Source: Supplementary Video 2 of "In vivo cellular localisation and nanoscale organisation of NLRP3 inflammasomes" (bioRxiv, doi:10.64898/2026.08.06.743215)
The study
The authors made mice whose own NLRP3, an inflammasome sensor protein, carries the red fluorescent tag mScarlet-I, and use them to study where NLRP3 is found in primary cells and living animals.

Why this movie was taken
It follows NLRP3 in the brain during prolonged systemic inflammation. Mice received intraperitoneal LPS (1 mg/kg at 0 and 12 h) and were imaged by confocal microscopy through a cranial window at 12 h and 24 h after the first dose. Part a (12 h): wild-type, without the tag, left; NLRP3-mScarlet-I, right. Part b (24 h): the final frame has three panels. Red is the 561 nm mScarlet-I channel; cyan is 488 nm autofluorescence, so non-specific signal in both looks white. In some 24 h clips yellow is hydrazide (elastin in artery walls), and cyan may instead be intravenous anti-CD45-FITC (leukocytes). Dotted lines outline vessels; arrowheads were added by the authors. Clocks are printed per clip without units (probably seconds). Scale bars have no printed length; related figure panels use 50 or 20 µm.

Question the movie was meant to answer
Where are NLRP3-mScarlet-I-positive cells relative to brain vessels at 12 h and 24 h after LPS, and how do they behave?

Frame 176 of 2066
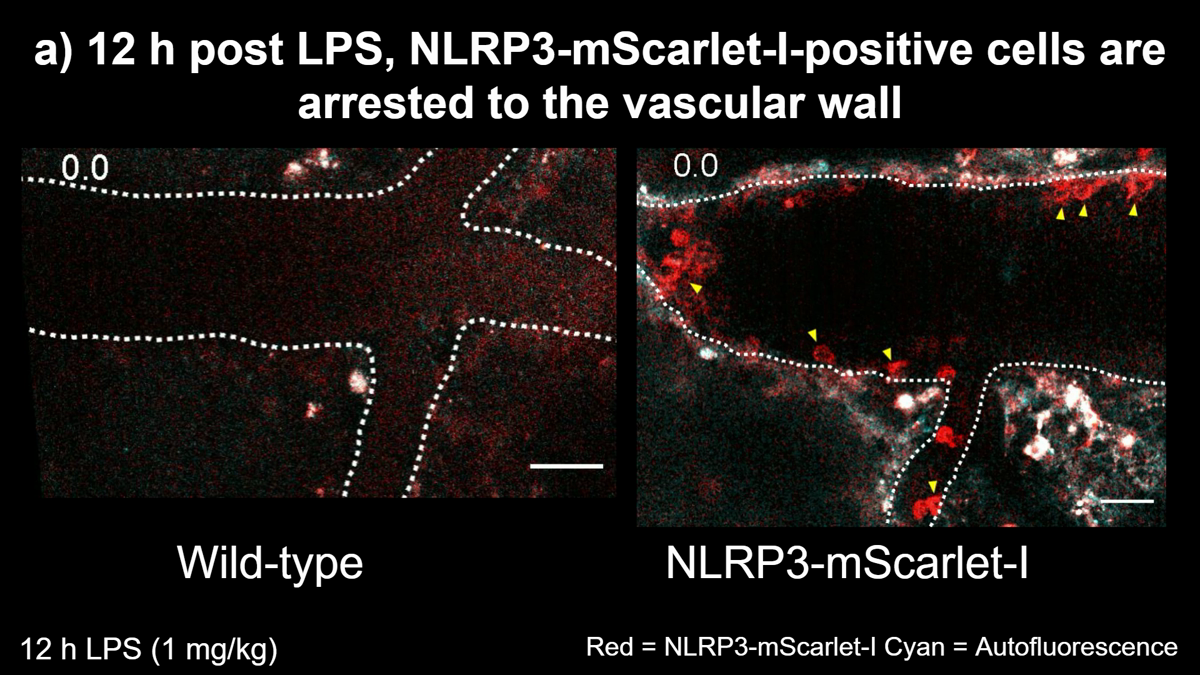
Blood leukocytes patrol the vessels at the surface of the living brain, and normally most pass the endothelium without stopping. In other work, systemic LPS changes this in two ways: endothelial cells display selectins and ICAM-1/VCAM-1 that capture neutrophils and monocytes, and TLR4–NF-κB signalling primes myeloid cells to make more NLRP3. Primed NLRP3 still needs a second trigger before it assembles with ASC and activates caspase-1, so the tag reports where the sensor is, not whether it is active. The movie asks which side of the vessel wall NLRP3-rich cells occupy, and whether they stay there.

At 12 h, NLRP3-mScarlet-I-positive cells already line the inner face of the vessel wall, singly and in clusters, and sit in the side branch and at its mouth, while the central lumen is almost empty of them. Several are rounded with a dimmer centre, as expected if NLRP3 fills the cytoplasm around a nucleus. The wild-type vessel has no such cells, so their signal comes from the tag. Bright bodies outside the vessels appear in both channels and in wild-type, so they are largely autofluorescent, perhaps resident macrophages. The luminal cells are probably neutrophils or monocytes, but no lineage marker is shown, and one frame cannot prove arrest.

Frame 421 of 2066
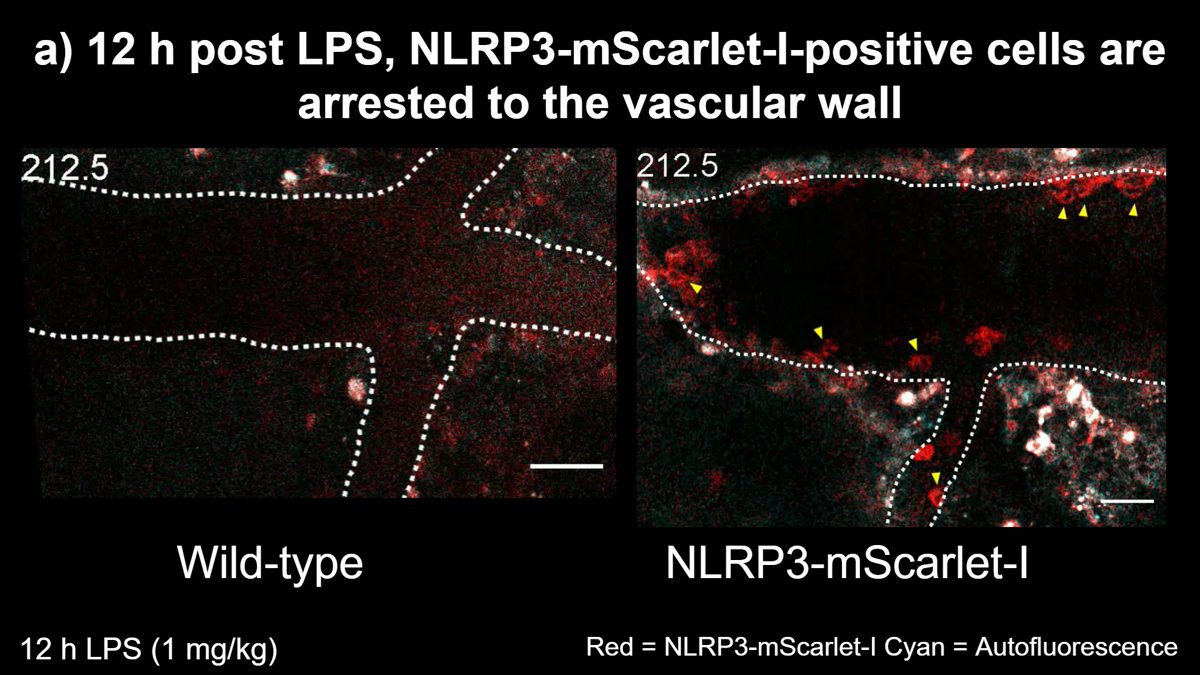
Some NLRP3-mScarlet-I-positive cells are now shown to be firmly held, while others stop only briefly. Over 212.5 clock units (probably seconds), the cluster at the vessel's far end, the group on the opposite wall and the lowest branch cell stay in place, so arrest is now supported. Of the two marked single cells, one shifts by about half a cell width while a neighbour settles against it. The other holds as a rounded cell, flattens against the wall at about 102–136, then moves about one cell width toward the branch mouth by 187. Adherent leukocytes spread in this way before they crawl, although replacement by another cell is possible.

Elsewhere there is turnover at several rates. The cell at the branch mouth holds for about 50 units, then leaves. In the branch most cells change between images, but one lodges near the held cell by 110.5 and stays about 100 units, dimming. A larger cell or small clump has just appeared at the junction. Integrins binding ICAM-1 or VCAM-1 probably hold the stable cells, and weaker selectin bonds the transient ones. Free-flowing cells would pass too fast to record, so the dark lumen does not mean they are absent. No marked cell visibly crosses the wall, and the wild-type vessel still lacks such cells.

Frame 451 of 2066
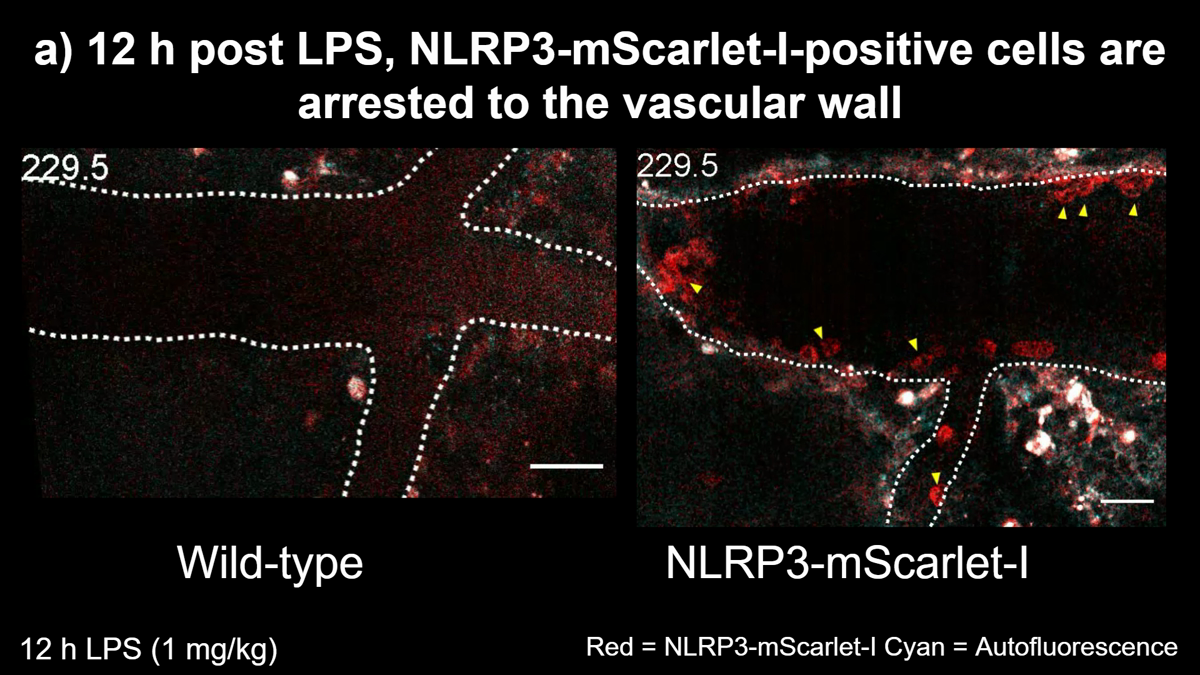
The split between held and passing leukocytes continues: over 17 clock units, the marked NLRP3-mScarlet-I-positive cells hold their places while unmarked ones turn over. The far-end cluster, the opposite-wall group and the lowest branch cell stay put, resisting flow as expected of integrin-held cells.

The larger body at the junction is gone by 221.0, leaving a smaller, dimmer cell in nearly the same place that is still there at 229.5. Probably a clump lost most of its cells while one stayed attached, though a shift out of the focal plane could look similar. By 229.5 an elongated body, perhaps two adjoining cells or one rolling, has appeared along the same wall past the branch mouth, with another cell farther along. In the branch, the upper wall-side cell is replaced by one lying more centrally. At 8.5 units between images, rolling, detachment and new capture cannot be told apart. No cell is seen leaving the vessel.

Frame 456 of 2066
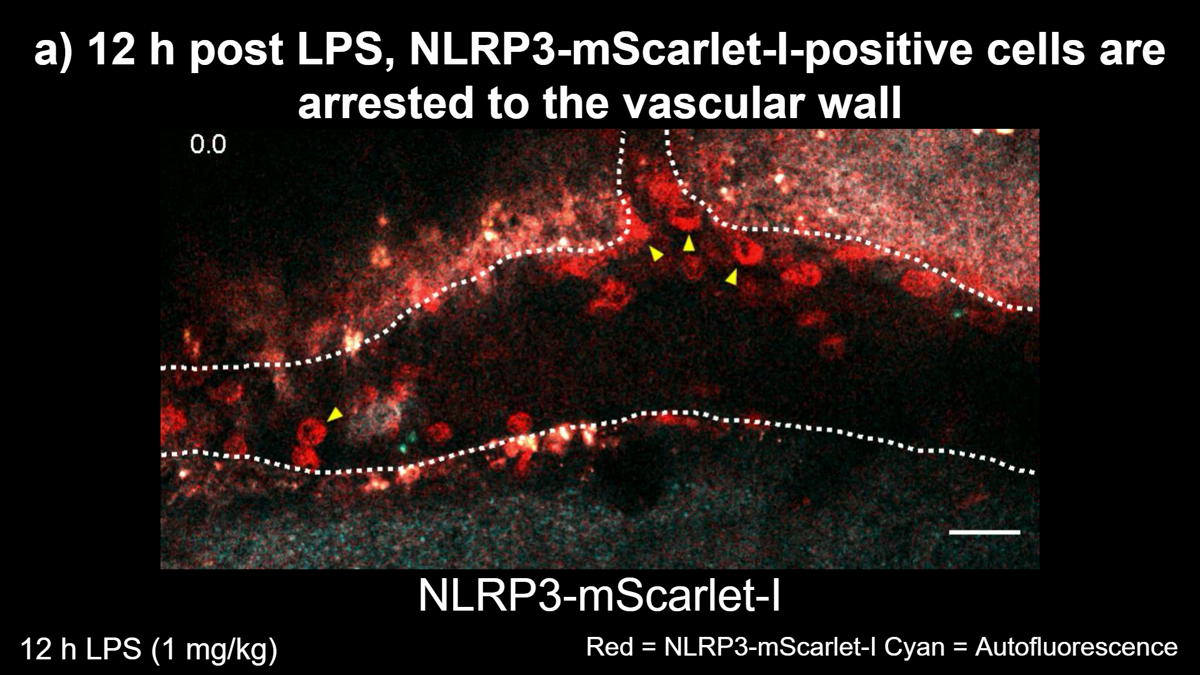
In a second tagged vessel at 12 h, NLRP3-mScarlet-I-positive leukocytes have again gathered on the inner side of the wall, so the first vessel was not a lone case. This is a new recording starting at 0.0, not a later state of the earlier vessel, and nothing moves yet, so it shows where cells sit but not whether they are arrested.

The cells crowd the branch mouth and the wall just beyond it, and again the narrower end, while the wide central lumen stays nearly empty. Slow or disturbed flow at the junction probably helps capture them, though local differences in adhesion molecules could do the same. Several marked cells are rings around a dim centre, fitting NLRP3 spread through the cytoplasm; no single dominant speck stands out, but this resolution cannot exclude assembly. A pale body near the narrow end and much of the tissue outside signal in both channels, so they are at least partly autofluorescent, and this clip has no wild-type comparison.

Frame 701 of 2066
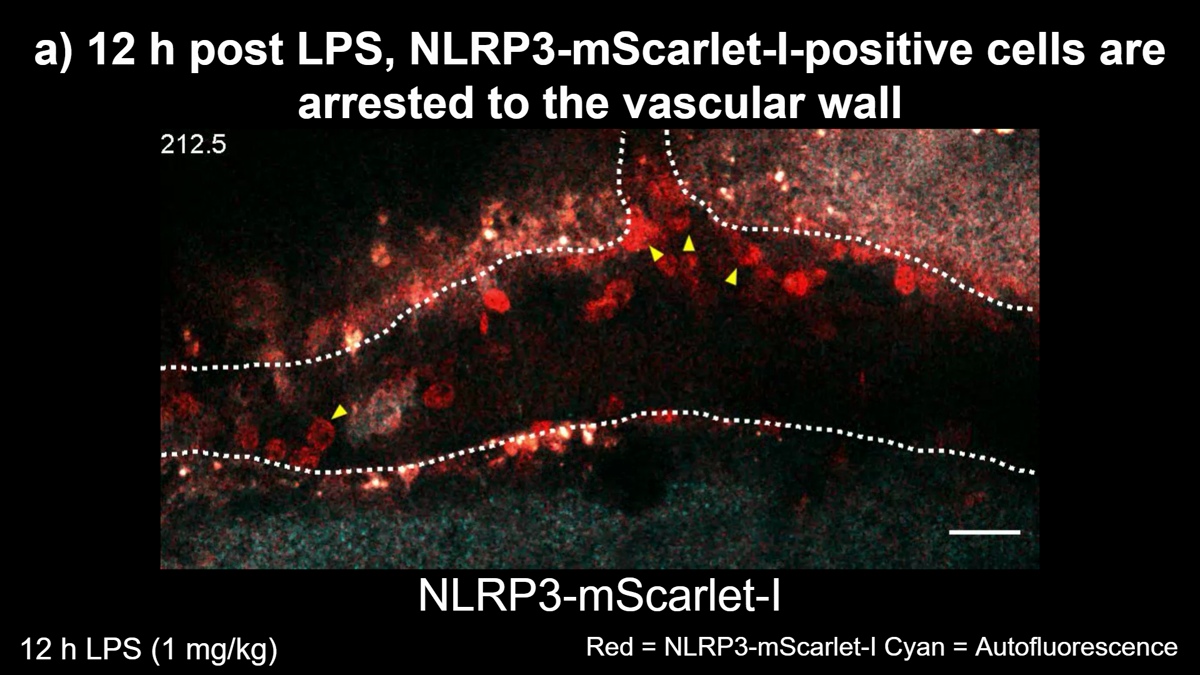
Leukocyte arrest now has time-lapse support in the second vessel: over 212.5 clock units, marked NLRP3-mScarlet-I-positive cells at the branch mouth and narrow end stay within about a cell width of their starting places. An unmarked group beside the branch also holds its position while changing outline, as adherent cells do when they spread or shift their grip.

Other contacts are brief, and one looks like rolling. Along the opposite wall, a ringed cell sits about 1.5 cell widths farther along at 34.0 than at 17.0, with a middle position at 25.5, and is gone by 42.5. Slow rolling on selectin bonds would do this, though different cells could have stopped in turn. Two bright cells and a dimmer one sit there at 68.0, and all are gone by 76.5. Beyond the branch mouth, cells gather around a persistent one by 68.0–102.0, then the group shrinks; by 212.5 a new cell sits on the same wall on each side of the junction. Thin tagged streaks in the lumen at 68.0 are probably fast-flowing cells smeared by the scan, so blood still carries positive cells past the arrested ones.

The rings of two marked cells blur late, probably through tilting or a focus change; this is no evidence of inflammasome assembly. No exit across the wall is seen.

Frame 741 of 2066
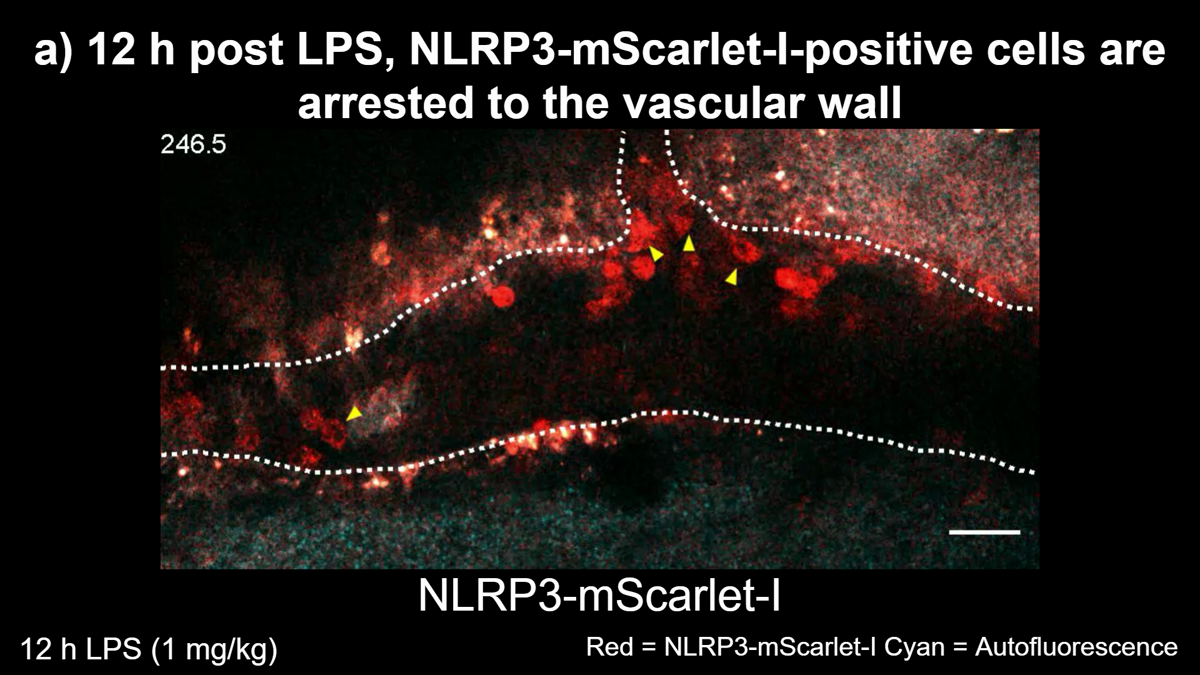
Firm arrest and brief capture continue side by side over these 34 clock units. The three marked NLRP3-mScarlet-I-positive cells around the branch mouth hold their places. At the narrow end, the marked cell ends roughly half a cell width nearer the pale body, which fits slow crawling on an integrin-held grip, though a push from flow or a neighbour swap is possible.

The two cells newly seen at 212.5 on either side of the junction meet different fates. The one farther beyond the branch is gone by 229.5, whereas the one short of it rounds up and stays put to 246.5, so capture can lead to arrest within the recording. The cluster just beyond the junction enlarges by 229.5–238.0 and is more compact at 246.5, while two rounded cells have joined the group on its other side by 238.0 and remain. Cells already attached may help catch new arrivals, but local flow could do the same. A small group on the opposite wall at 238.0 has left by 246.5.

The marked cell just beyond the branch regains its dim-centred ring, supporting a tilt or focus change for the earlier blur. Again, no cell visibly crosses the wall.

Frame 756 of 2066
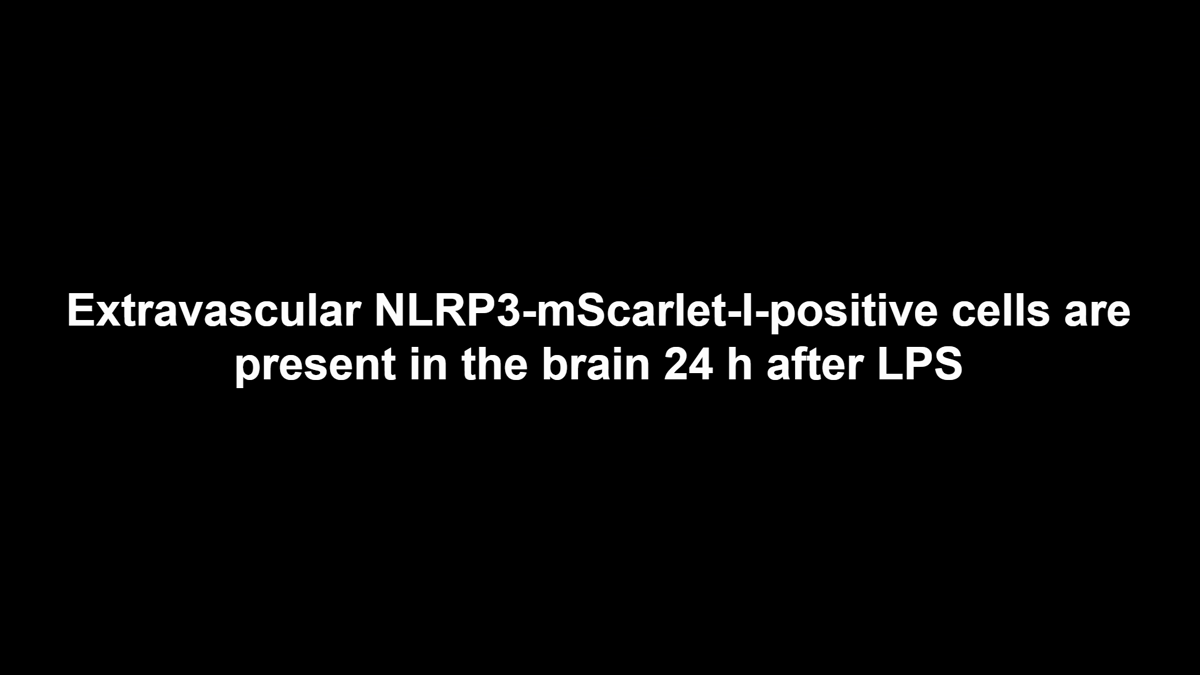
The 12 h recording ends at 246.5 with no further change in the cells, and a title now moves the question to 24 h, stating that NLRP3-mScarlet-I-positive cells lie outside brain vessels. That is the authors' claim; no 24 h tissue has been shown yet.

What the 12 h vessels established is tagged leukocytes held on the luminal side of the wall, with none seen crossing. In other inflamed tissues, arrested neutrophils and monocytes crawl to a permissive site, cross the endothelium, often at venules, and may pause in the perivascular space before passing the outer basement membrane. The second LPS dose, given at 12 h, could sustain that recruitment. Extravascular cells at 24 h would fit such a route, but would not prove it: resident perivascular or meningeal macrophages, or microglia, could instead have raised their own NLRP3. Lineage markers, shape and movement would help separate these, as would checking the autofluorescence channel.

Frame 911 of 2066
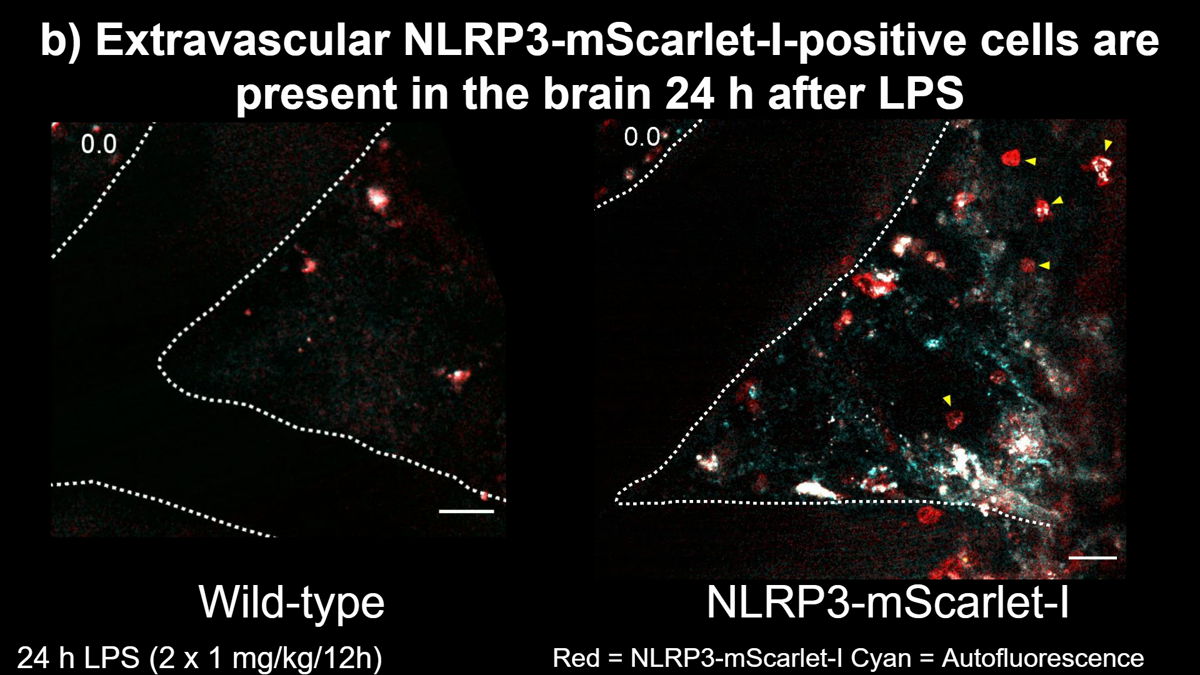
By 24 h, NLRP3-mScarlet-I-positive cells occupy the tissue in the fork between two vessel branches, beyond the wall that bounded the tagged cells at 12 h. Three of the five marked cells are rounded and almost purely tag-positive, some with a dim centre that fits cytoplasmic NLRP3 around a nucleus. The wild-type fork holds only a few bodies, mostly bright in both channels, so these cells' signal is probably real NLRP3.

The other two marked cells, and a larger irregular cell against the wall, combine tag signal with granules bright in both channels. Autofluorescent lysosomes or lipofuscin in a phagocyte would look like this, but the phagocyte could be a resident macrophage or one derived from a recruited monocyte. The smooth round cells better fit freshly recruited leukocytes. All of these are guesses without lineage markers. Recruitment may be continuing, since a ringed tagged cell still sits just inside the lower wall.

This is a new field at 0.0, so neither crossing nor migration has been seen.

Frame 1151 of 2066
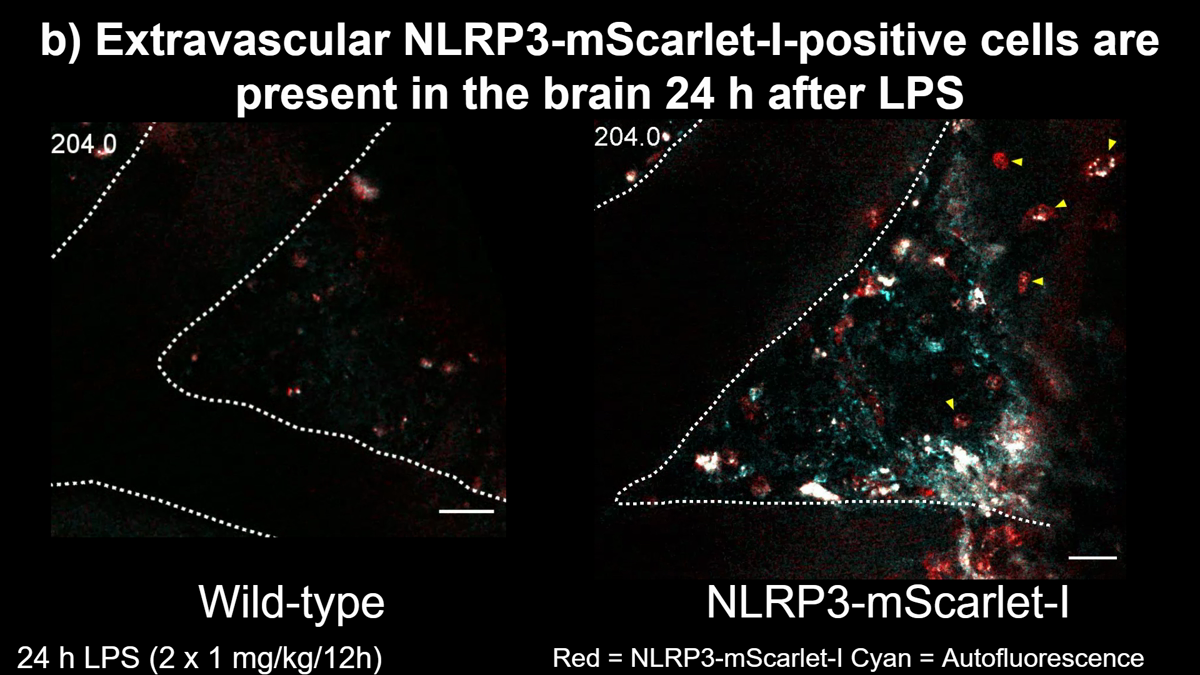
Some extravascular NLRP3-mScarlet-I-positive cells are now seen to be motile, while others mostly reshape in place. The marked cell farthest from the fork's tip along the upper branch shifts about half a cell width. The lowest of the four distal marked cells holds until 136.0, then lengthens and moves nearly one cell length by 204.0, as actin-driven crawling with pauses would do. The two granular marked cells stay put but are active: one sends a process out at about 25–60, pulls it back, then extends others in new directions, while bright granules shift inside both. Probing with little travel would suit macrophages, resident or monocyte-derived.

In the lower vessel, the ringed luminal cell is found about two cell widths nearer the fork's tip by 17.0 and fades by 34.0; another cell held at the wall at 85.0–93.5 is probably the one seen displaced the same way at 102.0. This fits rolling and brief capture at 24 h. Inside the upper wall, a tagged cell comes into view by 102.0 and then holds.

Just outside the lower wall, close to the cell held at 85.0–93.5, a small tagged body appears, dims at 136.0–153.0, then returns and enlarges. It could be part of a leukocyte that has crossed or a tissue cell drifting into focus, as wild-type bodies do; no cell is seen passing through the wall.

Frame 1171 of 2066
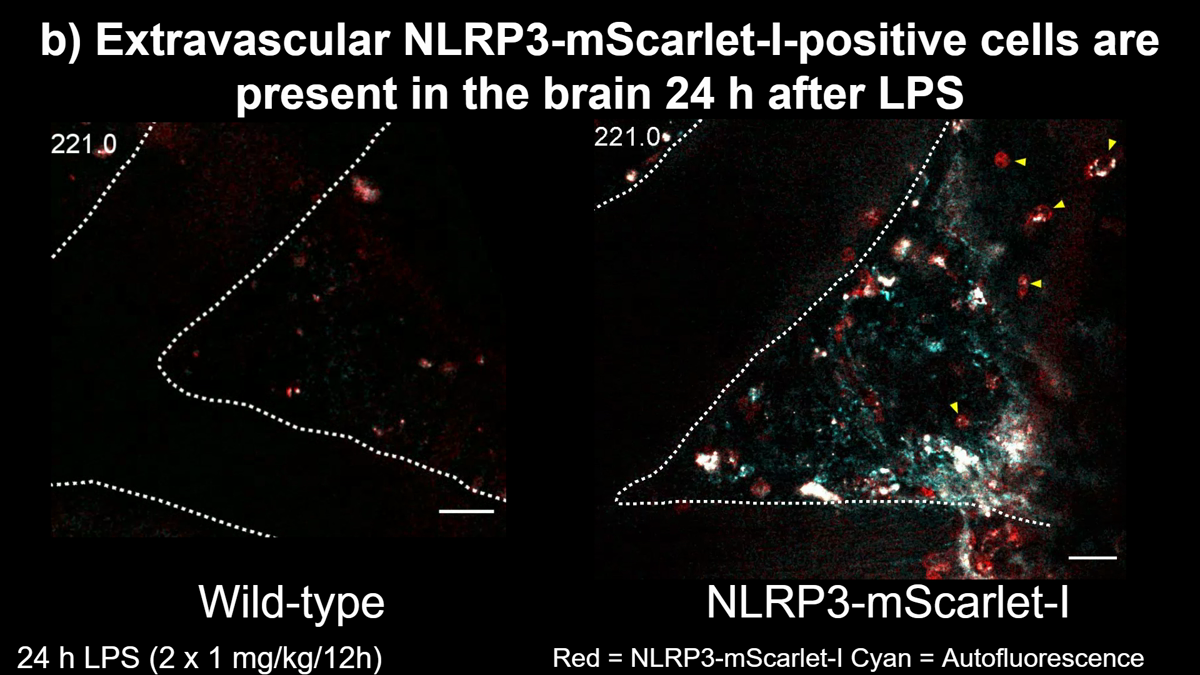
The extravascular NLRP3-mScarlet-I-positive cells mostly hold their ground over these 17 clock units. The lowest of the distal group, which had just lengthened and moved, now stays narrow and barely advances, which fits the stop-and-go crawling proposed earlier, although two intervals are too few to establish a rhythm. The granular marked cell farthest from the vessels rearranges its bright granules into a more open curve without travelling, so its contents or shape shift while the cell stays put. The small tagged body just outside the lower wall persists and remains almost purely tag-positive, so it was not a one-image flicker. The other marked cells keep their positions.

On the vessel side, a tagged cell persists against the inner face of the upper wall, and a dim second one appears beside the wall by 221.0, as does a faint body under the lower wall near the fork's tip. These are probably new brief captures, but a focus change could also reveal them, since wild-type bodies keep flickering in brightness. The wild-type tissue gains no comparable cells, and no tagged cell crosses the wall.

